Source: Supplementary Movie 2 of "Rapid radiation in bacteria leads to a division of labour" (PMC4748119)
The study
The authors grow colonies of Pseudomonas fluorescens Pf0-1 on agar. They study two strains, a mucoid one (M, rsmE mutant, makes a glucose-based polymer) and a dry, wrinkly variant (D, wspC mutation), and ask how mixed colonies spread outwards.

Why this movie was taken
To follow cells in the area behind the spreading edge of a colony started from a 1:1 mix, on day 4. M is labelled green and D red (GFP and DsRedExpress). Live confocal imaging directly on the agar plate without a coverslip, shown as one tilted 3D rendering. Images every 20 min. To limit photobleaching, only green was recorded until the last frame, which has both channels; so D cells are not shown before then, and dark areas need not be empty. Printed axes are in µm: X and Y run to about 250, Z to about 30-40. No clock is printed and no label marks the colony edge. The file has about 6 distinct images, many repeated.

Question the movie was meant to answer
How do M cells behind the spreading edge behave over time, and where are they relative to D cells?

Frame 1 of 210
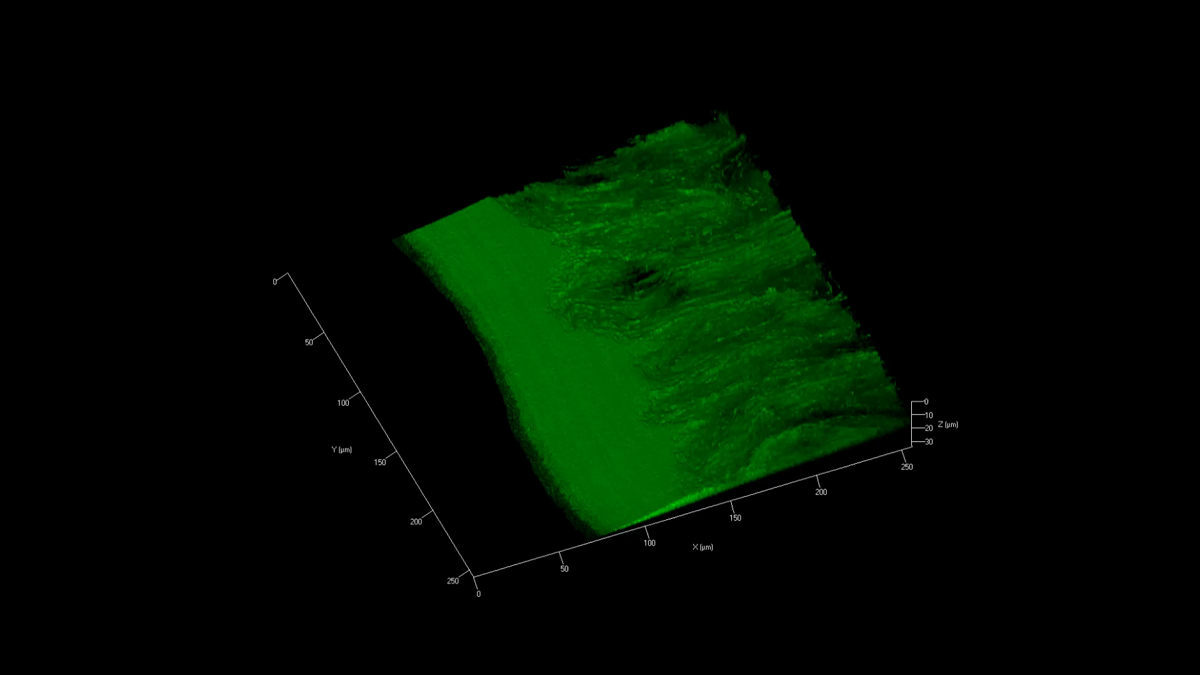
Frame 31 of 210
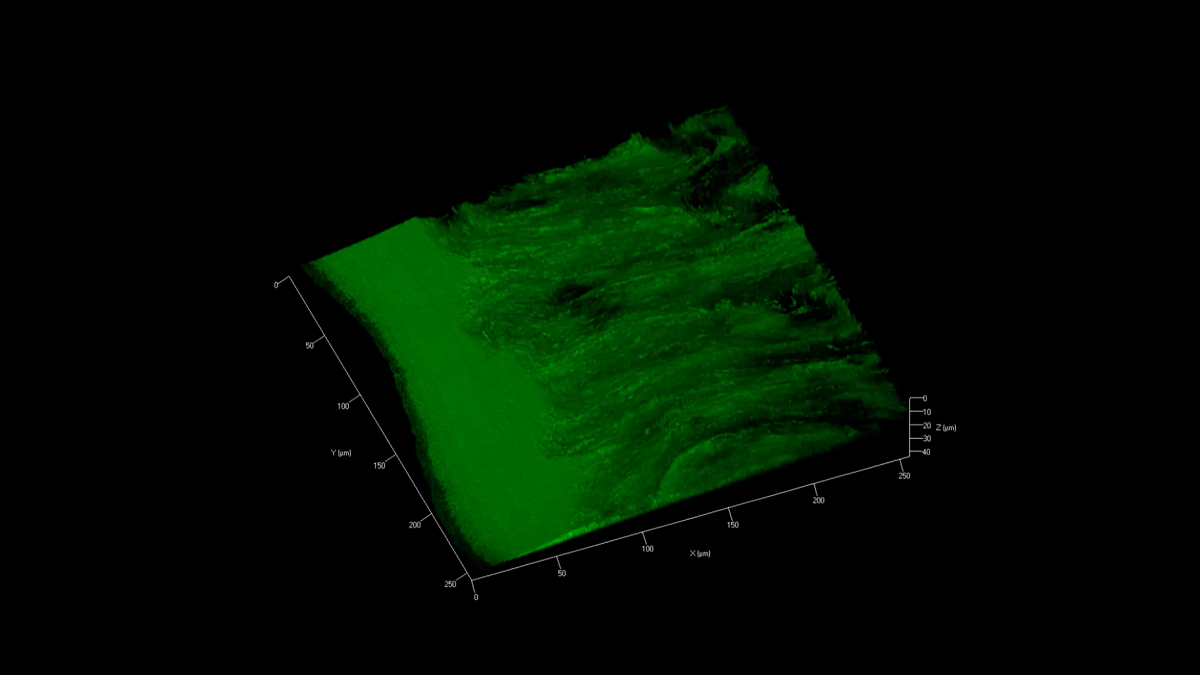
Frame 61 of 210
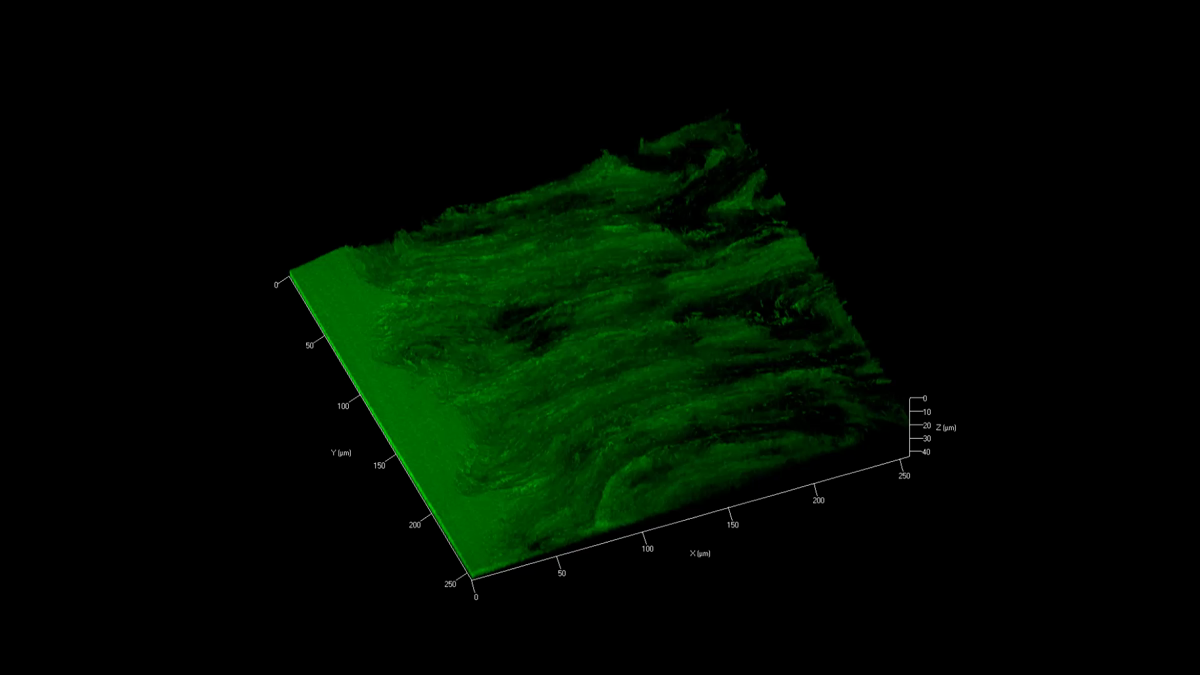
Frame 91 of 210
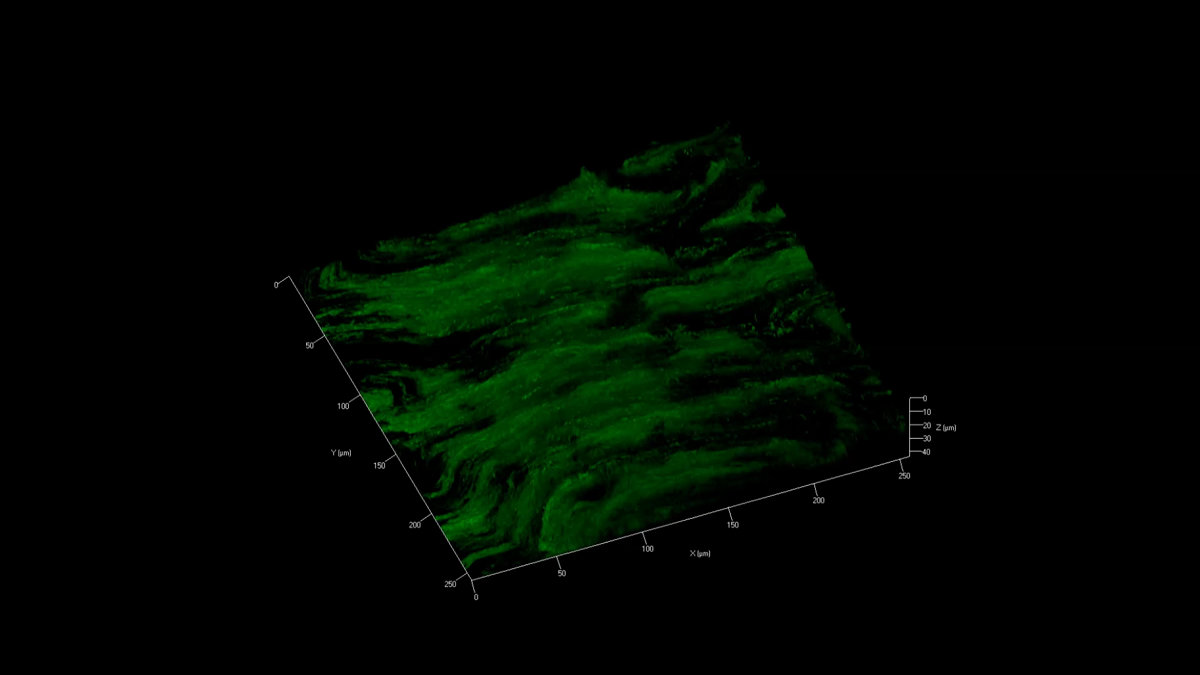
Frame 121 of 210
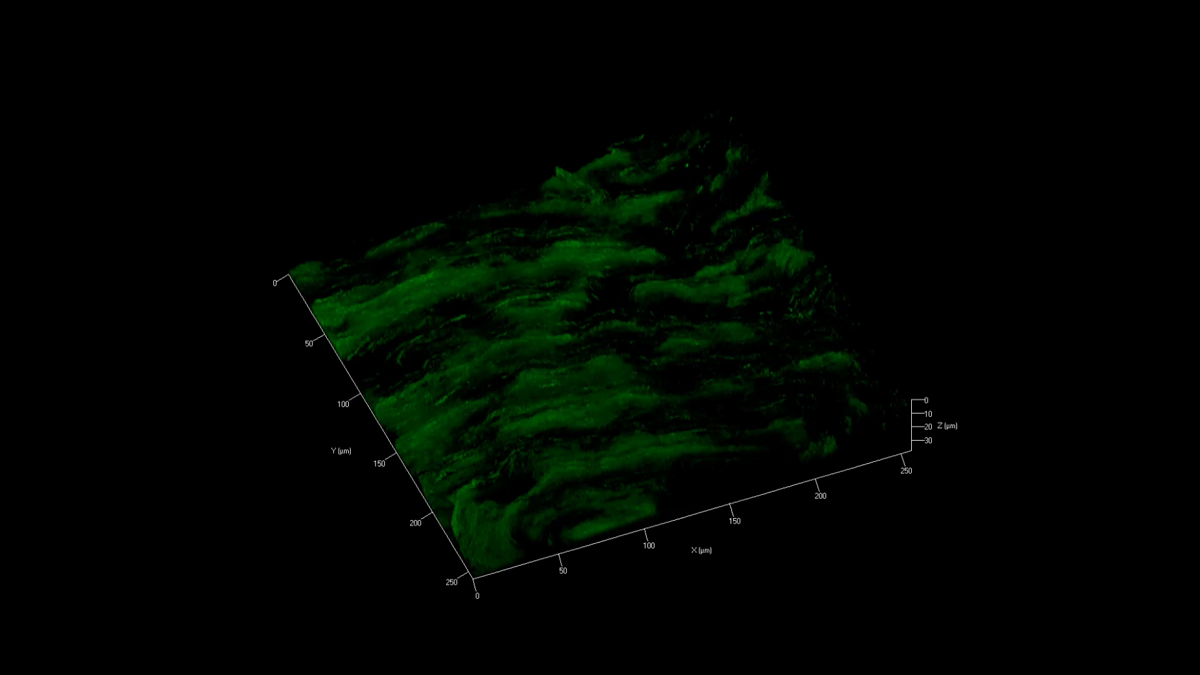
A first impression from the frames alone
M moves in a stretching flow that seems to travel with the colony edge. Seen: the M rim and its back margin advance about 50 µm per distinct image, while far-rear M falls from about 30 to 18, 10 and almost 0 µm per image. Any one patch slows as the edge leaves it behind, and speed against estimated distance from the edge looks similar in the early steps. Known: growth-driven colonies expand because cells in a peripheral zone add up their displacements. Inference: M is driven by a moving zone roughly 200 µm deep, behind which it is nearly stalled. At 20 min per image, a fall of about 2 µm/min over 170 µm is a stretch of about 0.7 per hour, high for division alone in a four-day-old colony. This suggests squeezing, swelling or liquid-like spreading as well as growth. A colony-wide slowdown, or a response to opening the plate for imaging, is not excluded because the edge leaves view after frame 31.

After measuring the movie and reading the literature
Hidden bacterial layer slides along behind colony edge
In two filmed mixed colonies, the green strain behind the edge, probably including the part lying under the red strain, is carried outward and slows steadily with distance behind the edge, reaching about a tenth of edge speed some 260 µm back in one of them.

Kim, Levy and Foster propose that dry D cells push a lubricating rim of mucoid M outwards. Their text and Movie 2 caption call M beneath D stationary, like ground under a glacier. The first reader instead saw M in a stretching flow that travels with the edge.

What cannot be tested comes first. There is no M-only movie, D was imaged only in the last frame, and neither M division nor patch depth is measurable. So the motion can be described, but its cause cannot.

Movie 2 has six distinct images. After flattening the tilted view with the printed axes, texture matching shows the rim advancing about 50 µm per 20 min. M at X 200-225 slows from 29 to 19 to 9.5 µm per step. Against distance from the edge, three of four steps fall close to one curve: about 2.5 µm/min near the rim, 1.6-1.7 at 137 µm, 0.3 at 262 µm, with up to 20% drift between steps. Predicting an unseen step from edge distance gives an error of 0.23 µm/min, against 0.65 from a fixed map. Synthetic shifts were recovered. The fourth step is not resolved: few vectors pass, those nearer the edge are half the predicted speed, and some in the far rear point inward.

The reader worried about a general slowdown. In Movie 1 the edge stays visible. From frame 91 on, in six of six steps, M at fixed edge distance keeps its speed, while M near a fixed place falls from 1.45 to 0.90 µm/min as the edge moves slightly faster. However, the whole field dropped by about a quarter just before that, so overall speed can also change.

In Movie 1's last frame D begins about 75 µm behind the edge. Much of the moving M is therefore probably under D, an inference from one frame. This refines the glacier picture: the stall looks like the rear end of a sliding layer.

The gradient is about 0.7 per hour in Movie 2 and 0.4 in Movie 1. The lower could be largely growth; the higher would be fast at 22 °C, but M also breaks into strands, so no added volume is needed. Pushing or drag by D, vertical shear, growth and swelling all remain.

Slower motion behind a colony edge is known. The nearest paper, on B. subtilis, tracked landmarks falling behind the edge (PMC9486643). Eight searches showed me no such profile for this two-strain system. I rate this a real new case of a known kind, in two colonies, with the mechanism open.

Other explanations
- Colony-wide slowdown or response to opening the plate: for, all fixed places slow in Movie 2, and Movie 1 has one whole-field drop of about 25% early on. Against, near-rim M in Movie 2 barely slows (51.5 then 48.5 µm) and in Movie 1 the edge speeds up while fixed M slows. About 10% as the main cause. 'Fixed place plus linear time' fits as well as edge distance (RMSE 0.236 vs 0.233 in Movie 2; 0.127 vs 0.132 in Movie 1), since the two are nearly equivalent at steady edge speed; only the rim separates them.
- Ordinary division in a peripheral zone alone: for, it gives the same kind of profile (simulation in PMC12106844), and 0.4 per hour in Movie 1 is not implausible. Against, 0.7 per hour at about 22 °C would be fast (established knowledge; not measured). About 25%.
- Vertical shear, with rear texture simply deeper and nearer the agar: for, M is basal under D. Against, fine and coarse texture agree, which does not resolve depth. May contribute, about 40%; compatible with the best explanation.
- Osmotic swelling or squeezing as an added driver: untested, about 20%.
- Render, drift or axis artefact: about 2%; axes agree within a few pixels in most frames.

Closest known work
- Nearest: PMC9486643 (opened). B. subtilis colony biofilms: tracked landmarks mostly fall behind the moving edge; interior biomass moves 0.87 µm/min against 4.25 µm/min edge expansion, with no gross outward motion at the agar side. Same kind of result. Left as new: two strains, with a measured speed-distance profile that travels with the edge in M, probably including M under D.
- PMC4748119 (source, opened): same movies, stationary M under D in words, no speed profile.
- PMC12106844 (opened at passages): E. coli, simulated horizontal speed against edge distance, confined to the peripheral monolayer.
- PMC5569112 (opened at passages): V. cholerae, swelling plus growth drive expansion; no such profile in what I read.
- PMC9578434 (opened at passages): Pf0-1 rsmE mucoid patches thought to push neighbours; no flow measurement found.
- PMC4613199 (opened at passages): swarm fluid flow at µm/s, a different phenomenon.
- PMC6491038 (search abstract only): two-phase spreading theory.

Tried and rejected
- Threshold tracking of the rim's back margin failed: it picked bright rear patches.
- The 91 to 121 step was not fitted by travelling, unchanged, halved or zero fields, and was left out of the collapse test. Its few near-edge vectors disagree with the prediction.
- Movie 1 steps before frame 91 were left out of the a check test because M reached too little behind the edge; they include a faster whole-field speed.
- A first run of depth-band and synthetic controls returned nothing; rerun smaller.
- M flux from brightness rejected: the render is opaque and display-scaled.
- Growth rate of M and motion of D cannot be measured: red appears only in the last frame.

